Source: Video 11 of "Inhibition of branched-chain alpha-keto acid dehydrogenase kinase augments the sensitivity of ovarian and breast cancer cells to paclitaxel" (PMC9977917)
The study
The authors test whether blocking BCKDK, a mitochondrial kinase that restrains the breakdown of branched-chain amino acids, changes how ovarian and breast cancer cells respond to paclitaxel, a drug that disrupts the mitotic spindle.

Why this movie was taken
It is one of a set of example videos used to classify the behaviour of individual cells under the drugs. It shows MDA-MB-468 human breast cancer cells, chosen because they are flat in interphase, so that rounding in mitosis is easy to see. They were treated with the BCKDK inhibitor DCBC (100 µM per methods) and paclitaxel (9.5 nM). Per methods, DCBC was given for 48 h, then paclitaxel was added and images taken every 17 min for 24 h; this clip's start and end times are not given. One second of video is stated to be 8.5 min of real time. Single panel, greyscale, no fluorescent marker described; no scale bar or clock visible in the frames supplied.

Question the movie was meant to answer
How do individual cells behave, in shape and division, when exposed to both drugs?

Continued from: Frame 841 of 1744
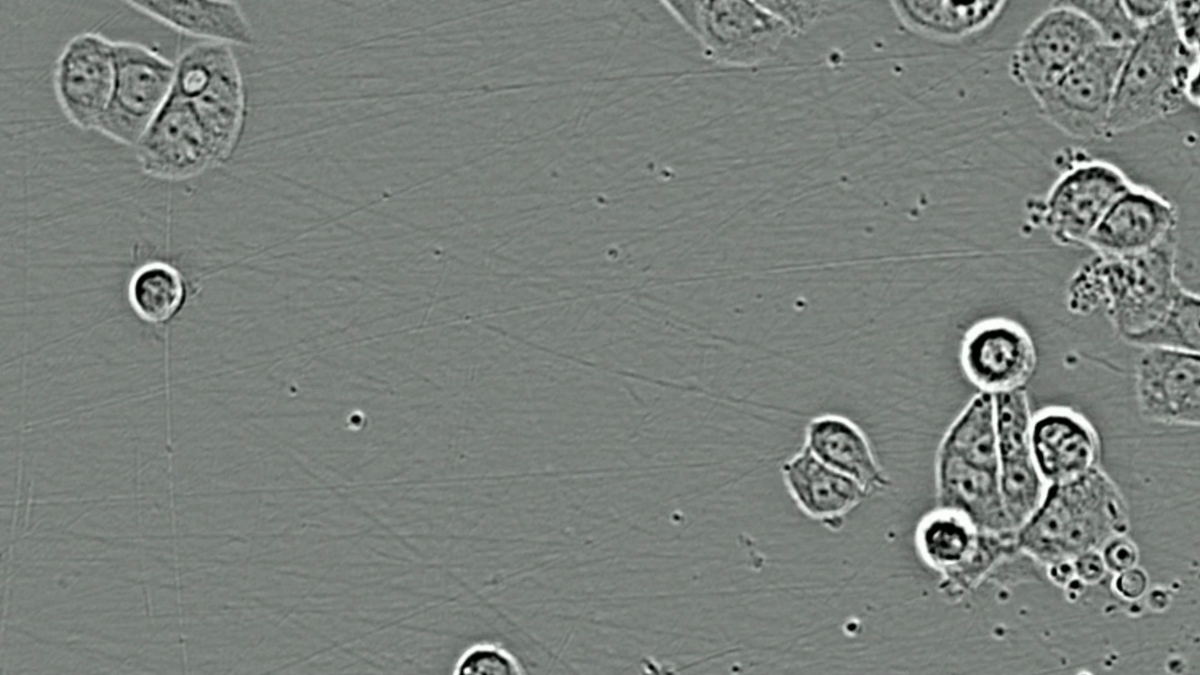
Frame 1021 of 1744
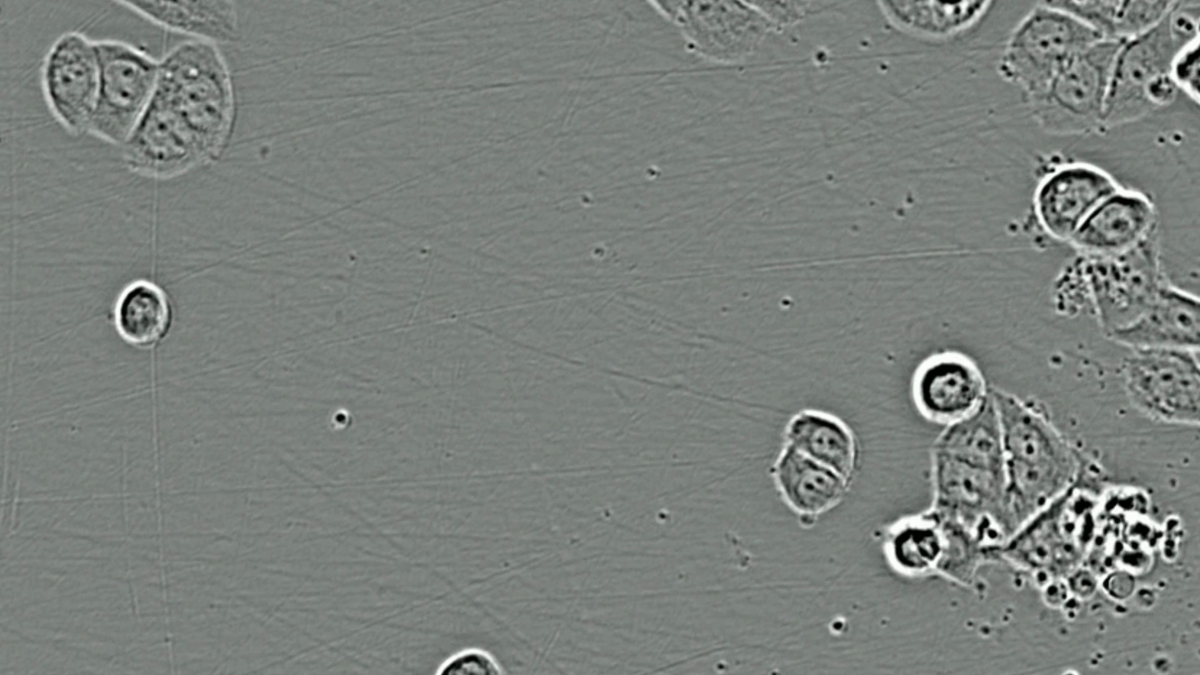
The domed cell in the lower island has died, so my reading of it as a mitotic entrant was probably wrong. Within one imaging step its smooth surface broke into a mass of blebs, and over the next two it fell into a cluster of fragments displaced outward over the neighbouring cell. In apoptosis, caspases typically cleave and activate ROCK1, and the resulting actomyosin contraction drives such blebbing. The earlier rounding was probably contraction before death; death early in mitosis remains possible. The short rounded phase argues against a prolonged paclitaxel arrest in this round, though an earlier mitotic error would be invisible.

The narrow adjacent cell has spread into the vacated space, so its adhesion and protrusion still work. In the left-hand island, a refractile inclusion in the broad cell broke up and largely vanished, perhaps a digested vacuole or debris leaving its surface. The small daughter and loose rounded cell remain intact, round and undivided.

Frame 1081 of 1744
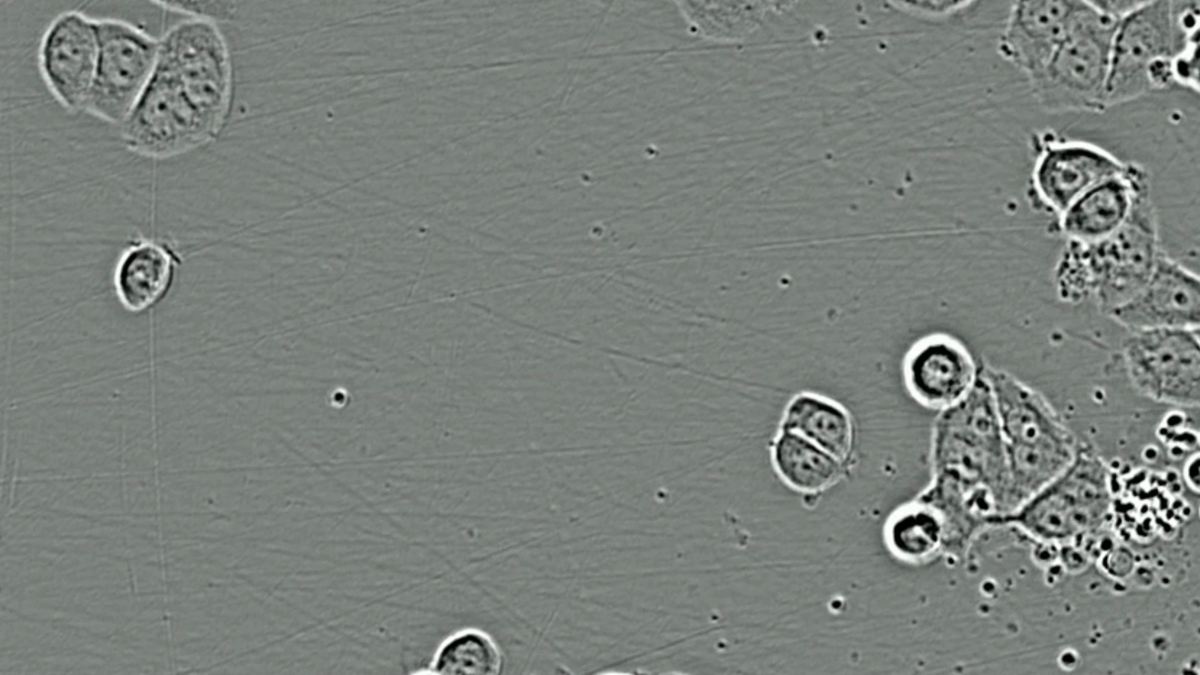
The dead cell's remains are breaking up and sliding off its neighbour. In one imaging step the large blebs have become a cluster of smaller bodies that has slid off the island, with other fragments lying beyond it. This fits late apoptosis, when blebs typically separate into apoptotic bodies and adhesion is lost. No engulfment is visible, so passive drift is the simpler explanation. The uncovered neighbour is flat, with clear nucleolus-like spots and intact borders, so the death has not visibly harmed it. Part of the spreading I described may simply have been this uncovering.

In the right-hand island, one cell of the upper pair has pulled in its pointed corner and become oval, its nucleolus-like spot less distinct than one step ago. This could be the first loss of adhesion before mitosis, or ordinary retraction.

The small daughter has become oval and put out short processes at one end, which favours a living cell trying to re-adhere over steady decline. The rounded cell at the lower island's base has lost its trailing fibre and become more spherical, probably through further loss of adhesion; mitosis or early death remains possible. The loose rounded cell still shows a nucleus-like outline with nucleolus-like spots and has not divided, while the small pair remains joined.

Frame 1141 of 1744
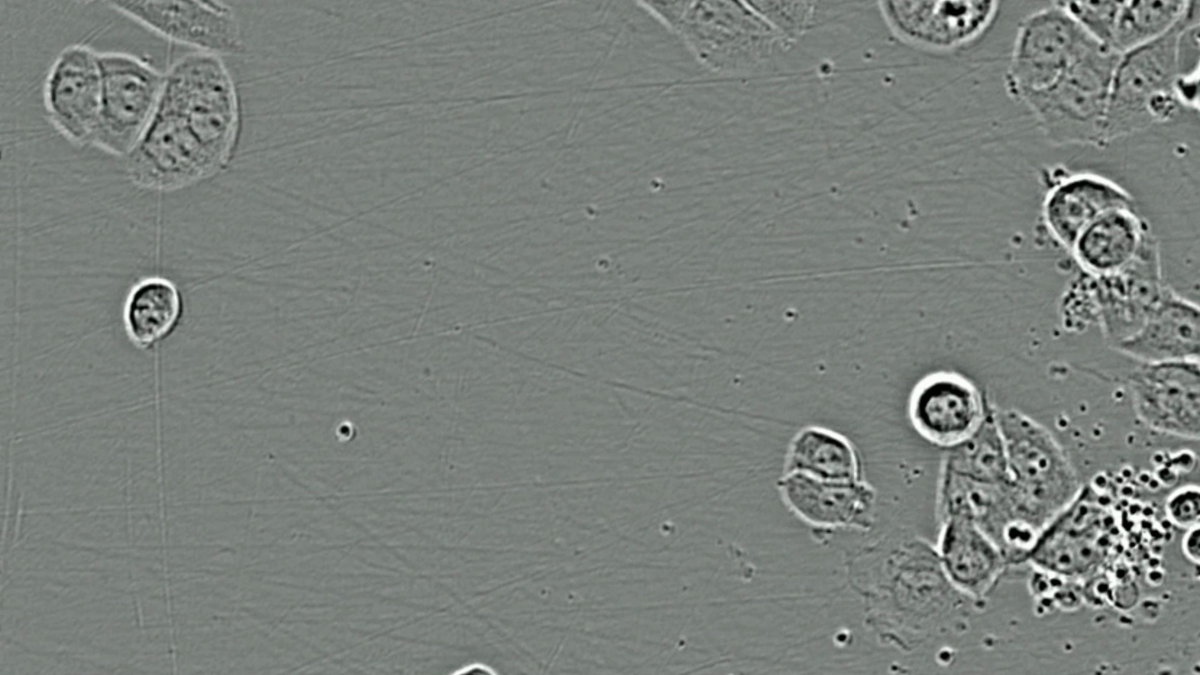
The rounded cell at the lower island's base has probably re-adhered and spread: within about one imaging step its refractile sphere is gone, and a very thin, granular sheet with a ragged, ruffled margin occupies its place. Actin-driven protrusion with new adhesions could flatten a cell this fast. It had been round in every image so far, about five hours, and no second daughter is evident. If it was mitotic, this would be a long arrest ending in slippage without division, but mitosis was never established. A single faint, ring-like nuclear outline with a central spot is already visible in the sheet, which argues against a ruptured cell losing its contents. Slippage under paclitaxel often leaves several micronuclei, and none is seen here, so re-adhesion of a non-mitotic cell is at least as likely. Detachment that leaves another thin cell exposed is not excluded.

In the right-hand island, the cell that had drawn in is now a rounded dome partly over its neighbour, its nucleolus-like spot lost among granules. This strengthens the case for mitotic entry, caught near its start, although the cell is not yet strongly refractile.

The small pair now behaves unequally: one cell has spread with a ruffled edge while its partner stays domed, their border intact. The small daughter has withdrawn its short processes, so that attempt at spreading failed. The loose rounded cell keeps nucleolus-like spots and remains undivided. The apoptotic bodies have scattered back against and over the neighbouring cell. Uptake is still not demonstrated.

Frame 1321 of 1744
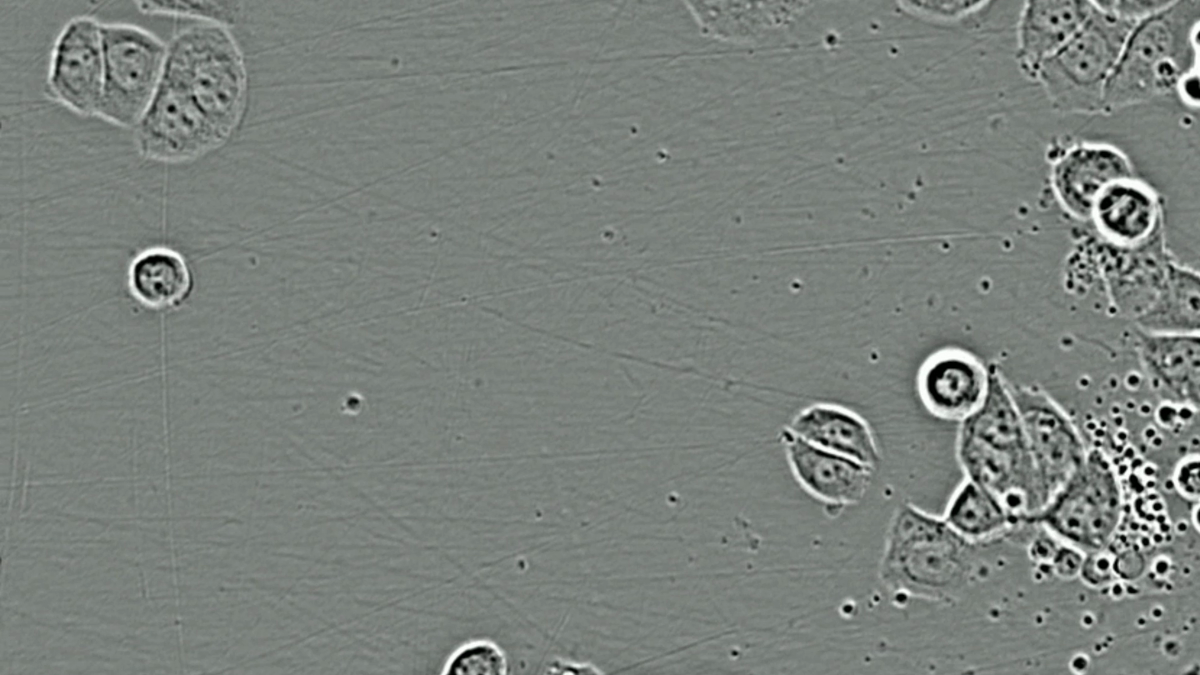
A cell of the right-hand island has probably entered mitosis. After drawing in and doming over its neighbour, it became strongly refractile within one step and has stayed so, its nucleolus-like spot gone and its interior filled with dark, roughly parallel bars. Condensed chromosomes on a spindle could look like this, though no DNA is labelled and early death is not excluded. It is the first cell here whose rounding can be followed from a flat, interphase-like state.

The spread cell at the lower island's base is alive and building contacts. Over about three imaging steps (roughly 50 minutes) its single nucleus-like outline with a nucleolus-like spot became clear. Its margin was still spiky and faint one step ago and has now resolved into firm edges meeting the narrow neighbour. This argues further against rupture. Exploratory actin protrusion has probably given way to more mature adhesions with some contraction. One nucleus-like outline and no second daughter are compatible with slippage, but simple re-adhesion explains them equally well.

The neighbour of the dead cell now bulges smoothly, with apoptotic bodies lined up outside its border, so most were lying on it rather than engulfed. The small pair has lost its inequality, the ruffle withdrawn and the border intact. The small daughter and the loose rounded cell remain round and undivided.

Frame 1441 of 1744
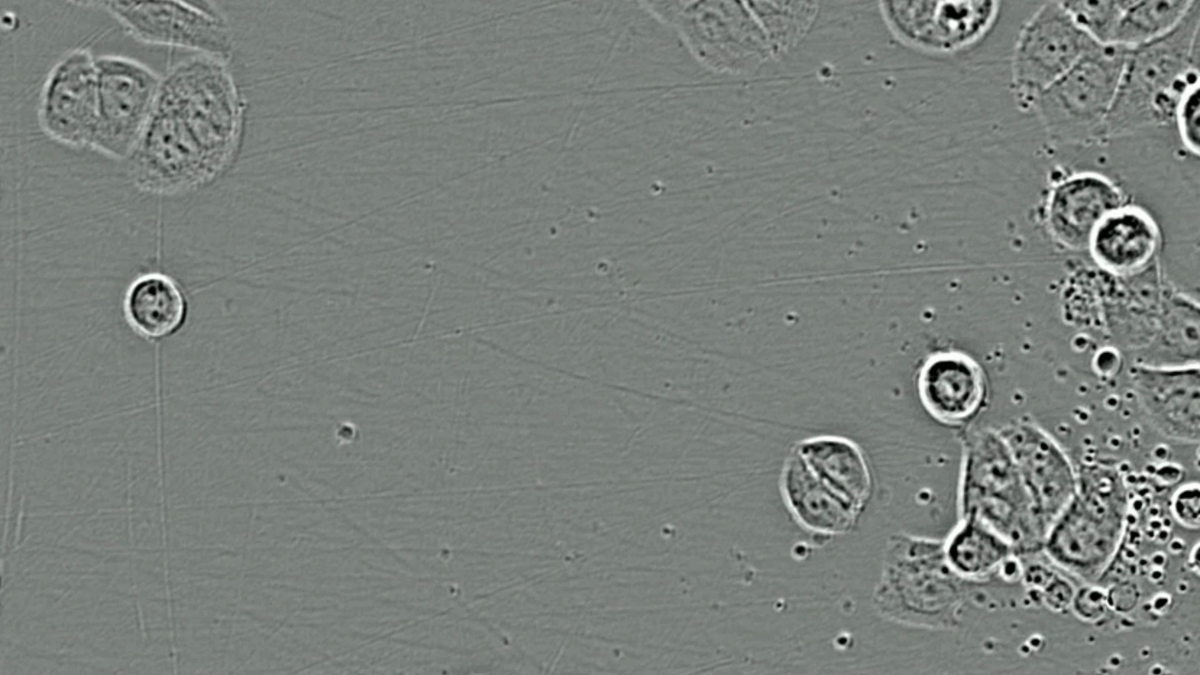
The interphase cells are still remodelling their edges under both drugs, and no cell has divided or died over about two imaging steps. At the tip of the lower island, two tapered cells have pulled in their points and broadened. The loose rounded cell stayed against the tip for the first step, then came free. The tip's actomyosin probably contracted as their weak contact failed. That cell's ring-like interior and central spot persist, so its mitotic status is still unresolved.

The spread cell at the island's base has turned ragged and granular again, with its nucleus-like outline less clear, so its contacts are still being rebuilt. Its border with the narrow neighbour holds, which suggests renewed ruffling rather than loss of the cell.

The probable mitotic cell on the right-hand island remains strongly rounded and undivided a little over an hour after it first became refractile, its dark bars now rearranged into coarse mottling. Moving chromosomes on an unsettled spindle would fit, and the smooth rim without blebs argues against death so far, but no chromosomes are resolved. The small daughter has still not spread, and the pair has turned with its border intact.

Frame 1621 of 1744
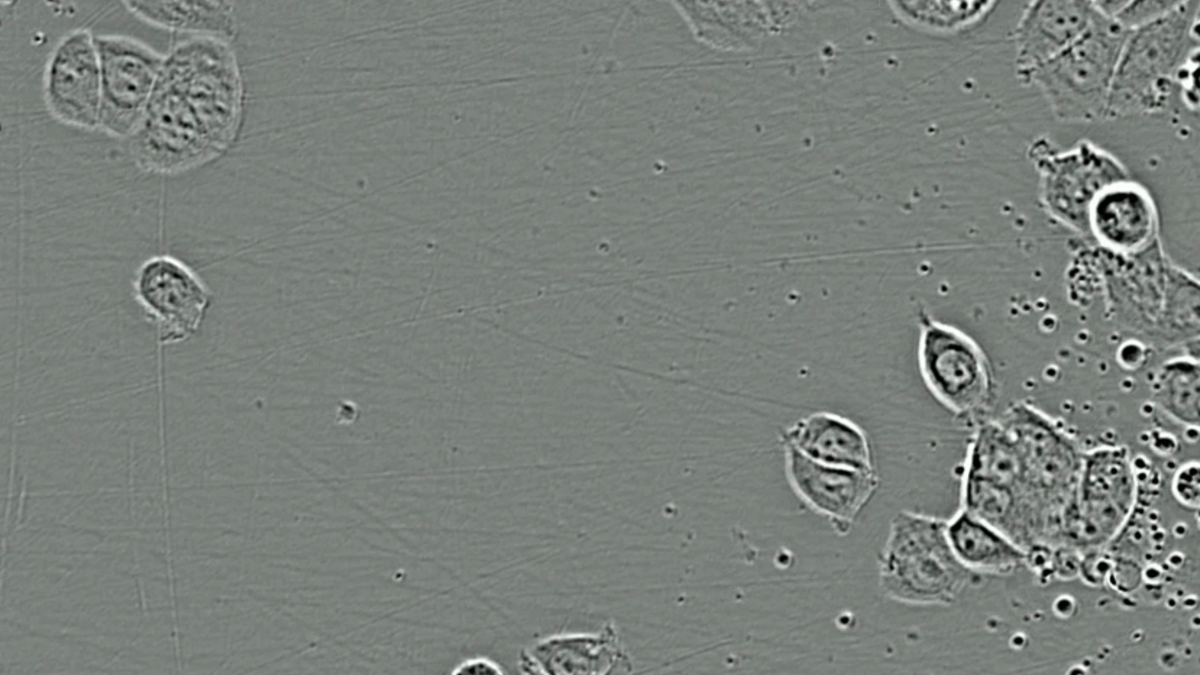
Two cells that had stayed round for hours have re-adhered. Within about one imaging step, the loose rounded cell stretched into a spindle, with a frayed process on its free side and a tapered end on the lower island's tip. It has held that form for two more steps, with a clear nucleus-like outline and nucleolus-like spot. This is an undivided interphase cell. Slippage from an earlier, unseen mitosis could produce it, but the spots seen while it was round make weak adhesion more likely.

The small daughter put out a one-sided ruffled fan in the same step, then broadened. Some six hours after division it can still protrude and adhere, which weakens my suspicion that it was dying, though its chromosome content stays unknown.

The border between the two cells at the lower island's tip has faded, probably through flattening or overlap; fusion is not shown. The refractile cell on the right-hand island remains round and mottled, while the cell beneath it has spread angularly, with a ragged edge. The small pair has extended ruffles, its border intact.

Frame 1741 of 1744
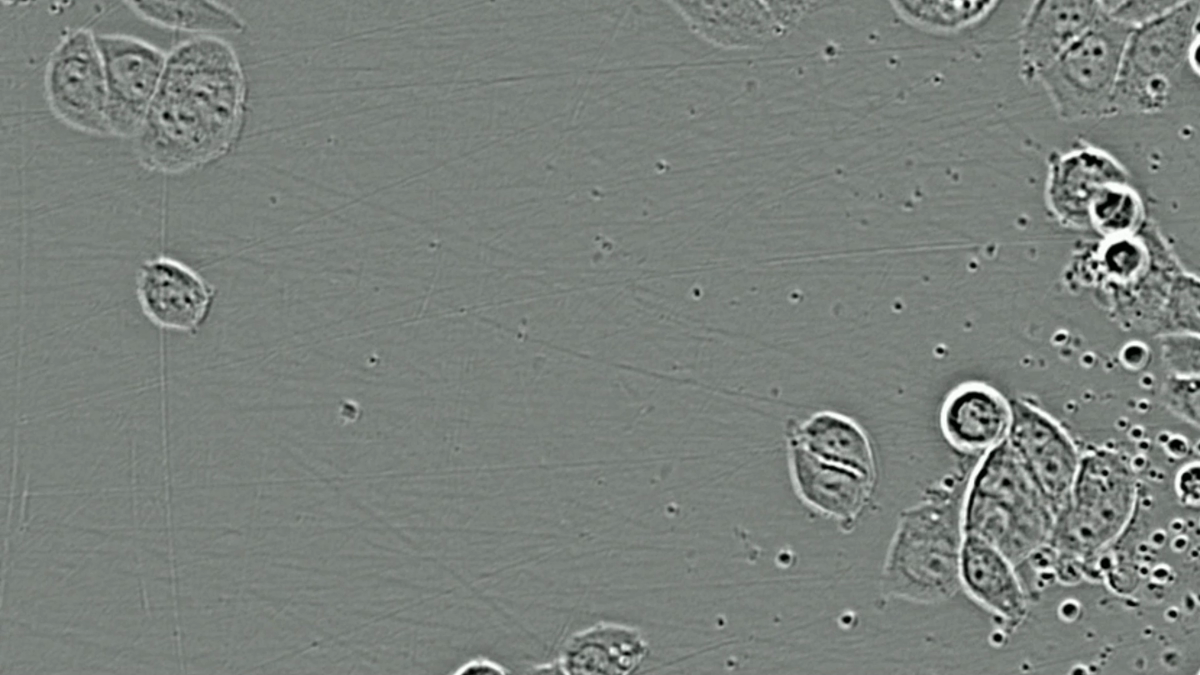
The refractile cell on the right-hand island was in mitosis and has apparently divided. It stayed whole and mottled, then within about one imaging step two smaller round cells in contact took its place, and both persist one step later. Their sizes fit near-equal halving of the parent, so a second cell under both drugs has probably left mitosis with a working contractile ring. Unlike the first division, this one can be timed: the cell had been flat with a nucleolus-like spot, drew in, rounded, and was then strongly refractile for at least two hours, dividing about two and a half hours after it domed. Untreated cells often finish mitosis in about an hour, so this suggests a moderate delay rather than lasting arrest, but no control is in view. Neither daughter has spread, so death could still follow, and chromosome segregation cannot be judged.

In that same step the spindle-shaped cell lost its processes and rounded against the lower island's tip. Its nucleus-like outline persists, so failed adhesion is likelier than mitosis. The border between the tip cells is visible again, arguing against fusion, while the narrow neighbour has elongated. The small daughter of the first division has withdrawn its ruffle but remains attached, and the small pair is still joined.

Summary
MDA-MB-468 cells normally round by loosening adhesions and stiffening actomyosin, then divide and respread; paclitaxel threatens this by perturbing spindle microtubules. The clip holds 30 images 17 min apart, about 8.2 h. The isolated rounded cell apparently divided by 0.85 h. Its daughters separated on a thin strand at 1.7 h, then rejoined. One spread repeatedly and polarised at 2.8 h, but only one small cell, probably its sister, remained at 3.1 h. That cell stayed mostly round, began to broaden at about 7.1 h and remained attached. A lower-island cell domed at 4.0 h, blebbed one step later and had fragmented by 4.8 h, consistent with apoptosis. A cell at that island's base, round for about five hours, flattened undivided at 5.4 h with a single nucleus-like outline and kept remodelling its edge. The loose rounded cell spread undivided at 7.1 h, then rounded again at 7.9 h with its nucleus-like outline intact. A flat cell of the right-hand island drew in, domed at 5.4 h, stayed strongly rounded for at least two hours and divided by 7.9 h. Most other cells stayed flat and motile.

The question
Partly answered. Under both drugs, responses vary between cells: two apparent divisions into two (frames 181 and 1741), one interphase-like or early-mitotic death (841–1081), and long rounding followed by respreading without division (1141 and 1621). Only the second division has a visible entry; about two and a half hours from doming to division suggests moderate delay rather than lasting arrest. The authors place this clip under 'reversing cytokinesis', with an arrow on the single cell left at 3.1 h. The daughters did come back together, but that cell is the size of the smaller sister and about a third of the parent's volume, so loss of the other daughter explains it better than fusion. No multipolar division was seen. Slippage is possible for cells that respread undivided, but unproven because mitosis was not established. Chromosomes are unseen and the second pair's fate is unknown. Without untreated or single-drug controls, this movie cannot assign any behaviour to paclitaxel, DCBC or their combination.

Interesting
First, rounding is not always mitosis here. The loose cell kept nucleus-like features while round for almost seven hours (1141, 1741), suggesting poor interphase adhesion that could inflate mitotic counts, whereas the second dividing cell lost its nucleolus-like spot as it rounded. I am fairly confident; H2B and paxillin reporters, with single-drug controls, would test it.

Second, the first daughters stayed linked by a strand at about 1.7 h, then came together (377–421), and only one of them held the smooth, bright oval already present in the parent. The strand could be a persistent intercellular bridge, perhaps delayed by trapped chromatin, and the oval a vacuole or a nucleus. A bridge is plausible; chromatin in it, and unequal inheritance, are speculative. Imaging tubulin and CEP55, with DNA and LAP2 staining, would distinguish these and test whether daughters ever truly re-fuse.

Third, the small pair changed orientation repeatedly while keeping its border throughout. Strong cell-cell adhesion may outlast weaker, rapidly renewed attachment to the dish, letting the pair move as a unit. The persistent border is clear, but the mechanism is a guess. E-cadherin imaging, cadherin blockade and traction-force measurements could test it.

